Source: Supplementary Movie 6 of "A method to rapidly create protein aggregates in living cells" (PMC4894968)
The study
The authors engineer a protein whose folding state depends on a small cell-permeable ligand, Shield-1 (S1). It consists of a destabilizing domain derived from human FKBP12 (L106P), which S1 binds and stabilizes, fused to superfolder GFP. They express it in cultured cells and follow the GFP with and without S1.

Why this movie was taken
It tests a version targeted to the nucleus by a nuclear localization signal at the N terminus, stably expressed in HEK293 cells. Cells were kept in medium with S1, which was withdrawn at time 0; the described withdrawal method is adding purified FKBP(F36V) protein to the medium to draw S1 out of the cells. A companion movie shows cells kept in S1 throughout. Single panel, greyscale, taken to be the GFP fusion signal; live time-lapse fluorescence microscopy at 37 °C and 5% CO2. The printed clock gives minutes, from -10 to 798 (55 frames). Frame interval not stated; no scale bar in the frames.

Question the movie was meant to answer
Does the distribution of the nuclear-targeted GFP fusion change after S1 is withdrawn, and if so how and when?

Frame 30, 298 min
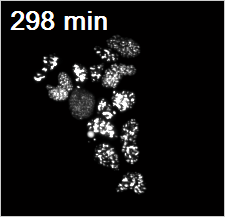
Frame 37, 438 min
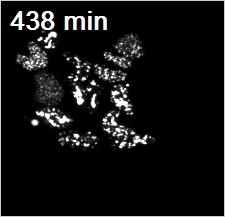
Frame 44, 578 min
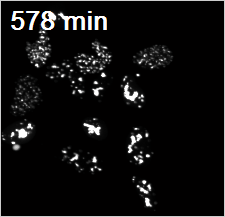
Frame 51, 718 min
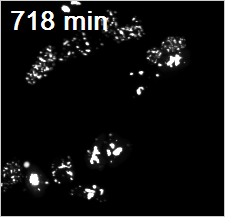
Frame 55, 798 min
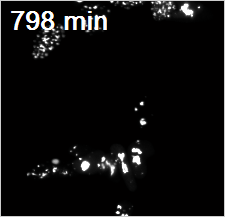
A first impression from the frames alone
A late, dim diffuse GFP pool in cells with large masses may be cleaved or non-imported GFP rather than residual folded fusion. Seen: a faint, sharp-edged haze surrounds the large masses. It brightens late, and by 738-798 min in the flank cell and the branched-mass cell it appears to reach beyond a nucleus-sized oval into a spindle or capsule. Established: superfolder GFP is very stable, and free GFP is small enough to pass nuclear pores. Inference: if proteases remove the unfolded FKBP domain together with the N-terminal localization signal, the leftover GFP would stay bright and spread through the whole cell. Blocked import, a leaky envelope, or new protein kept soluble by induced chaperones would look similar. The haze seems absent from cells with many fine foci, which would link it to the late assembly state.

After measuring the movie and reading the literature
Faint GFP haze around late nuclear clumps
Hours after the stabilizing ligand is withdrawn, nuclei whose GFP has gathered into a few big clumps also show a weak even glow; in 4 of the 5 cells followed it stays within a roughly nucleus-sized outline as displayed, and in 1 of 5 a much fainter tail reaches outside it, so nothing here shows that the glow is freed GFP.

The tests that would name the cause - a GFP blot, cycloheximide, an envelope marker, an import reporter and unclipped raw images - cannot be run from this movie. What follows is about where faint GFP is seen.

After Shield-1 is withdrawn the nuclear AgDD-GFP fusion forms many foci, and in some cells these later merge into a few saturated masses. A dim haze surrounds the masses in 5 of 5 such cells followed. It is more than glare: light from isolated bright bodies mostly ends within 3-4 pixels, whereas the haze persists at 5-6 pixels and is off-centre from the mass. Late brightening is well measured in only one isolated cell, the branched-mass cell, where it roughly doubles from 498 to 698 min without shrinkage. The neighbour rises weakly until cells touch. Haze is already clear at 478-558 min, earlier than reported, and sparse-focus cells have low rather than proven-zero gaps.

The cleavage idea needs GFP to spread through the cell, because free GFP crosses pores (established knowledge). I tested for a faint zone beyond the haze. A clear one appears in 1 of 5 cells, the flank cell at 718-778 min, as a one-sided patch of 81-140 pixels. The branched, round and bottom cells have little or none; the neighbour is ambiguous and its outline is large for a nucleus. The branched cell and neighbour do not gain joint area when they meet. Against even the flank result, the same test returns 72-125 pixel patches at frames 2-3, before withdrawal, for a reason I could not find. The 798-min capsule lies among overlapping cells. Black clipping and nuclear thickness could hide cytoplasmic GFP, so cleavage is disfavoured, not excluded.

The Shield-1 control has no masses and only focus blur; the early nuclear movie ends too soon. The cytosolic construct shows diffuse GFP beside masses but no clear time trend. No second late nuclear movie exists.

I favour a residual, newly made or chaperone-held nuclear fusion pool, about 50%; optics 18%, cleavage 15%, import or envelope failure 12%, other 5%.

The paper does not describe the haze; Fig 3b of this field ends at 8 h on a black display, and all supplementary figures were checked. The nearest opened paper, PMC11648907, follows the cytosolic construct and reports proteasomal loss and persistent masses, without such a pool in the passages read. What remains new is small: one field's faint late nuclear haze.

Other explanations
1) Cleaved GFP lacking the NLS, about 15%. For: rise in the branched cell, tail in 1 of 5, sfGFP stability (established knowledge). Against: 4 of 5 without a clear tail; in the flank the inner zone (10-25 counts) is several times the tail (1-5). Not excluded because of clipping and thickness. Untested: no blot.
2) Failed import, leaky envelope, mitosis or dying cell, about 12%. For: tail in 1 of 5; for any constant clipping offset, tail/haze at the flank exceeds the cytoplasm/nucleus ratio before withdrawal (about 0 beside 144 counts). Against: nuclear enrichment persists; no division or rupture demonstrated. Untested: no marker.
3) Optical: light from out-of-focus saturated masses, rounding, overlap, about 18%. For: tail-like patches of 72-125 px also occur at f2-3 before withdrawal; field-wide faint pixels rise with defocus and crowding in the S1 control; bigger steps at f51-55 coincide with contact. Against: plateau with its own edge beyond measured glare; rise in the isolated branched cell at stable area.
4) Other, including another overlapping cell or autofluorescence, about 5%.

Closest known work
Nearest opened paper besides the source: PMC11648907 (targeted passages plus 12,000 characters; SI not opened). Same: agDD-GFP in HEK293T, HEK293 and HeLa after S1 withdrawal, masses persisting in high-load cells, proteasome-dependent loss of fluorescence. Differs: cytosolic construct; no late diffuse or cleaved GFP pool in the passages read. Source PMC4894968 (opened): same movie; diffuse AgDD discussed only with S1 present or re-added. What is left as new: only the description of a faint late haze in the nuclear construct in one field. Not opened: PMC11398357 (preprint of the above); PMC3011017 (abstract: polyQ-GFP exists as soluble species and inclusions, the general kind); PMC4725827 (abstract: tagged TDP43 cleaved to a fragment that forms inclusions). Incomplete proteasomal degradation of GFP is recalled from memory only; searches 25 and 34 did not find it.

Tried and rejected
Point-spread glare as sole cause of the haze: disfavoured by controls. Onset at frame 47: rejected. Spill as a general property: rejected, 1 of 5. Outline growth of branched+neighbour: not found at f50-52; f53-55 merged with further cells and not testable. Field-wide faint-pixel count: non-specific, up to 813 in the S1 control when blurred. Movie 2 percentile trend: no steady trend (p75 8-16), so only presence is used. Gap medians with fixed centres that drift off the cell (big dim cell f38, f44; branched f48-50; left stripe) were discarded. Absence in dense fine-focus cells: not testable.

